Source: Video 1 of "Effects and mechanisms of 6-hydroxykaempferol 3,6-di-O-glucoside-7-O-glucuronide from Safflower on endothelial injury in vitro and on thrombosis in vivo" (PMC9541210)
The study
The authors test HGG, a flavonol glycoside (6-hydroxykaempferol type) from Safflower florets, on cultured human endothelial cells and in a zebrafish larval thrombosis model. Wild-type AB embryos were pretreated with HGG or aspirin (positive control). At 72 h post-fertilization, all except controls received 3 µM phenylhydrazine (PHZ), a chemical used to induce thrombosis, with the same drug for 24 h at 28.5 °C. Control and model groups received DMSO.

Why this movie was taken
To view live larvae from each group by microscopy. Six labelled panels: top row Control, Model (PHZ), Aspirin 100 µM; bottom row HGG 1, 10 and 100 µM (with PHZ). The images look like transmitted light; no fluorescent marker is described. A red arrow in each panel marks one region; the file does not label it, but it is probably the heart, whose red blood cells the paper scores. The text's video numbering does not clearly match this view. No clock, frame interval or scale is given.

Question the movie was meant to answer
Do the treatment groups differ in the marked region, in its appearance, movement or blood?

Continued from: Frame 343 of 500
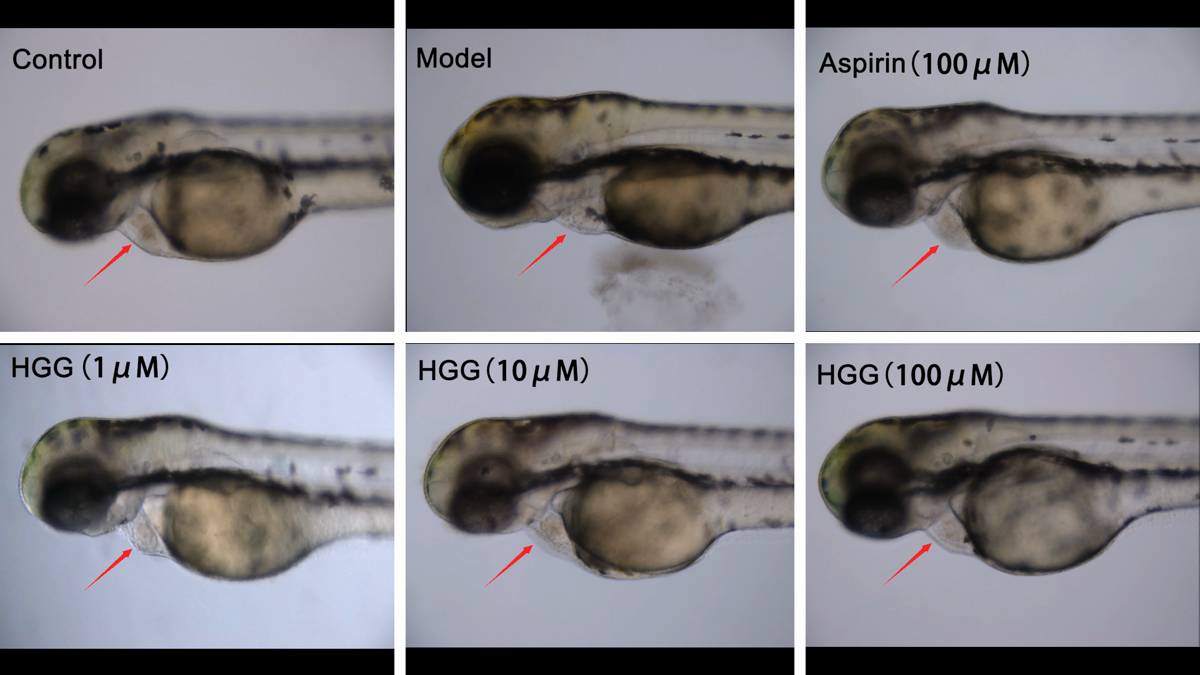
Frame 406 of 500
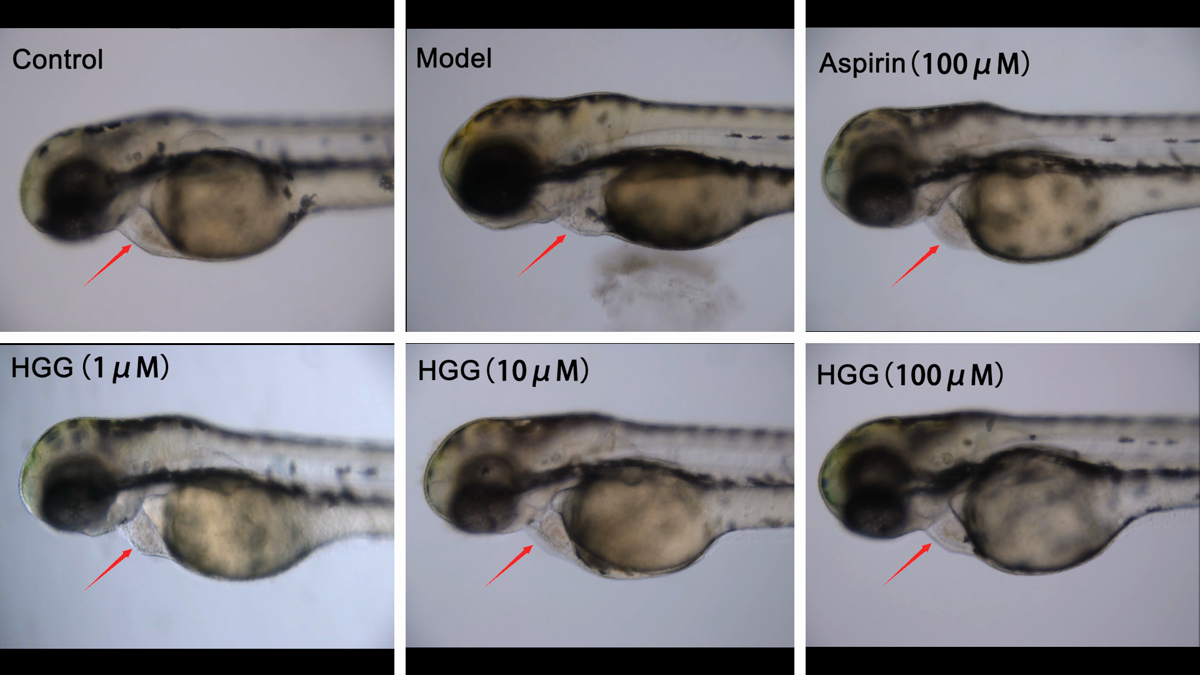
The 10 µM HGG heart pauses a third time. After beats about 17 to 18 frames apart, two contractions are separated by about 30 frames, around frames 375 to 405, with the chamber relaxed in between. Its earlier gaps were similar, so this larva occasionally misses or delays a beat yet recovers its rhythm at once. Whether HGG, PHZ, handling or this individual's pacemaker is responsible cannot be judged from one larva.

The 1 µM HGG chamber ends full again after its contraction, reaching close to the pericardial edge, and has repeated the cycle about every 11 to 12 frames. The sac, eye and yolk stay in place, so this is rhythmic contraction and refilling rather than drift or lasting collapse.

The control has gone through several more atrial-to-ventricular transfers and ends with its atrium refilling, which explains the paler, more spread tint beside the yolk. At 100 µM the faint pool keeps crossing between chambers at the shortest cycle of the six. The Model and aspirin hearts beat regularly about every 14 frames, the Model without a visible tinted pool. No heart stops, and no group shows a lasting change in this stretch.

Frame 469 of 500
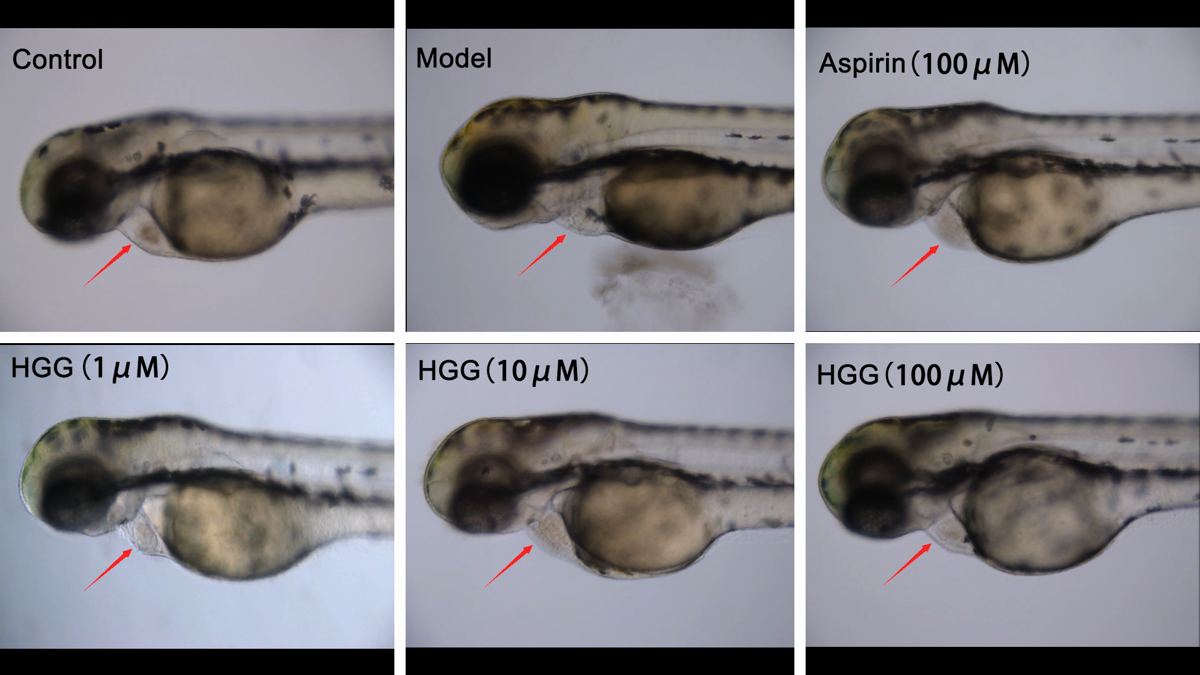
The control heart repeats its two-chamber stroke. At frame 442 tint bridges the atrium and the ventricle, at 457 the ventricle is filled while the atrium beside the yolk is nearly clear, and at 469 a new compact pool sits in the atrium and the ventricle is empty. Red cells pass through both chambers on each beat and are replaced from the yolk side. The beat stays close to 14 frames, so neither the rhythm nor the blood load is visibly failing.

At 1 µM HGG, the finely grained chamber alternates between a fuller shape and one drawn back from the pericardial edge. The 10 µM heart has resumed beats of about 17 to 20 frames after its pause. At 100 µM a faint pool still moves between chambers, so this heart also carries some red cells.

The Model heart keeps beating in step with small wall movements. Its spot beside the yolk stays dark, as a pigment cell would, and no tinted pool is seen to pass. The aspirin heart region becomes weakly darker and paler with each beat under its grainy cover, so a momentary even tint is a phase of the beat rather than a gain in red cells. Protection remains unranked.

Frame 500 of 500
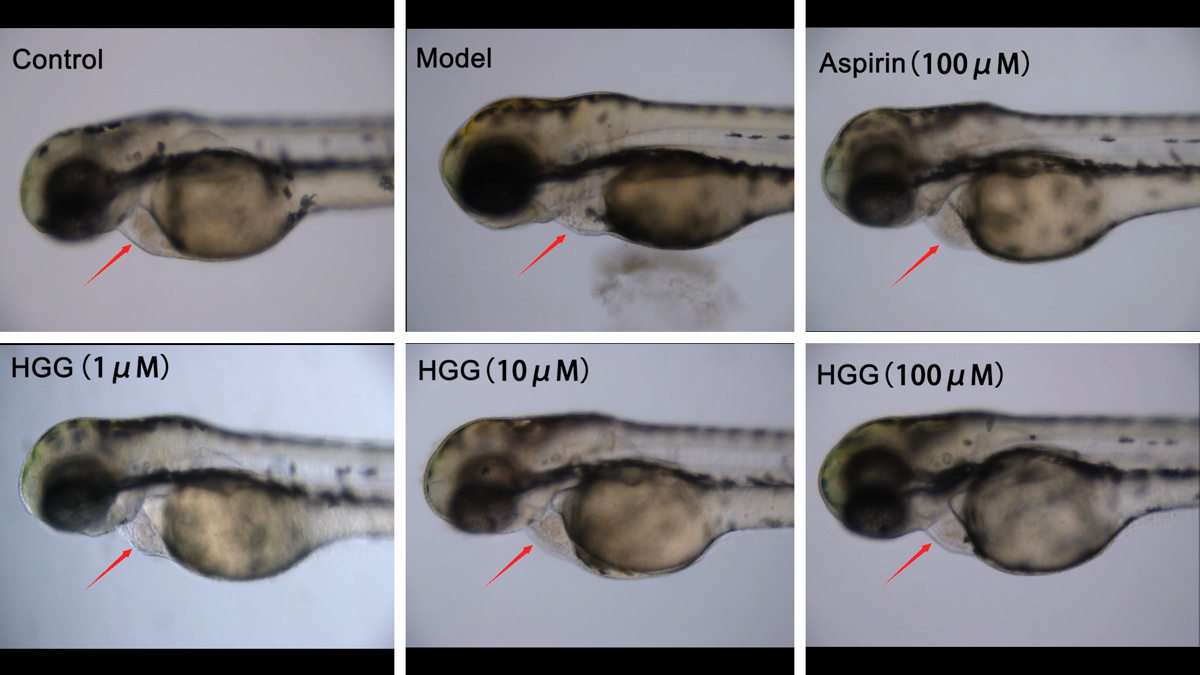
All six hearts are still beating at the end of the movie. The control ends with its ventricle tinted, its atrium largely emptied and a few red cells entering again at the yolk margin, so it is caught just after a forward transfer. At 1 µM HGG the chamber is broad at frame 485 and ends as it begins to narrow again, within a steady sac. The 10 µM heart keeps regular beats here, and the 100 µM heart still moves a faint pool between its chambers.

The aspirin heart region pulses weakly, and its passing shade reflects the beat under grainy overlying tissue rather than lasting red-cell recovery. The Model heart contracts as regularly as the control and aspirin hearts, yet no tinted pool passes through it.

The contrast is therefore between hearts that all pump and hearts that carry visibly different amounts of tint. The control carries the most, the Model little or none that can be seen, and the treated larvae lie between. This fits red-cell loss from the circulation after PHZ, partly spared in the treated larvae. With one larva per group and differing views, focus and brightness, however, neither clotting nor protection by HGG can be established.

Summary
The larval heart fills with venous blood and pumps it onward by rhythmic contraction inside a pericardial sac. Haemoglobin gives red cells a natural tint, so a filling chamber darkens and an emptying one pales. No clock is shown, so times are frame numbers.

All six hearts beat from start to finish: about every 14 frames in the control, Model and aspirin larvae, 11.4 at 1 µM HGG and 10.5 at 100 µM. At 10 µM HGG the usual beat is 16 to 20 frames, with three isolated gaps of 27 to 30 (frames 90 to 117, 207 to 235, 375 to 405). In the control, red cells collect in the chamber beside the yolk, probably the atrium, and cross into the one nearer the throat, probably the ventricle (186 to 190; 342 to 343). A fainter pool makes the same crossing at 100 µM HGG. The 1 µM HGG chamber fills (332 to 338) and narrows (338 to 343) in each beat. The Model heart contracts regularly but no tinted pool is seen to pass through it. No heart visibly fails or recovers, so any treatment difference preceded filming.

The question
The groups differ in the blood the heart visibly carries, not in whether it beats. The beat-by-beat swing in tint is largest in the control, smallest in the Model (about a quarter of the control's, and partly wall and pigment movement), and intermediate in treated larvae. Among the HGG larvae it rises from 1 to 10 to 100 µM; aspirin lies close to 1 µM HGG. This order fits preserved circulation of red cells, but it is only suggestive: there is one larva per group, and view, focus, overlying pigment and brightness differ. The aspirin panel shifts focus, settling by frame 316, and the 1 µM panel brightens around frames 333 to 346.

The paper's companion tail movie agrees in direction. Moving blood is evident along the main tail artery and between the muscle blocks in the control and all three HGG larvae, whereas the Model tail shows no comparable flow, only slight shifts of pigment cells. Focus shifts make the aspirin tail harder to judge. Other PHZ work reports slow tail flow, red cells gathered in the tail vein and less blood in the heart [PMC7164150]. Neither movie separates clotting from loss of red cells by haemolysis, and one larva per group cannot establish protection.

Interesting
1. The Model heart keeps a control-like rhythm with almost no visible red-cell load (frames 1 to 500). I am confident of the beating and fairly confident of the weak tint, but not of its cause: cells may be trapped in the tail or destroyed. Counting labelled red cells in the heart and tail of many larvae, with a stain for fibrin, would separate these.

2. The 10 µM HGG heart pauses three times in relaxation, then resumes its rhythm. The gaps are clear; a drug effect is a guess, since neither the 1 nor the 100 µM larva shows them. Longer recordings with atrial and ventricular calcium imaging in many larvae, including HGG without PHZ, would show whether the pacemaker or conduction is at fault.

3. The Model larva's yolk looks smaller and darker than the others' from first to last frame. This could reflect altered yolk use, but orientation, lighting or individual variation could explain it, so my confidence is low. Yolk area and lipid staining in age-matched siblings, under fixed illumination, would test it.

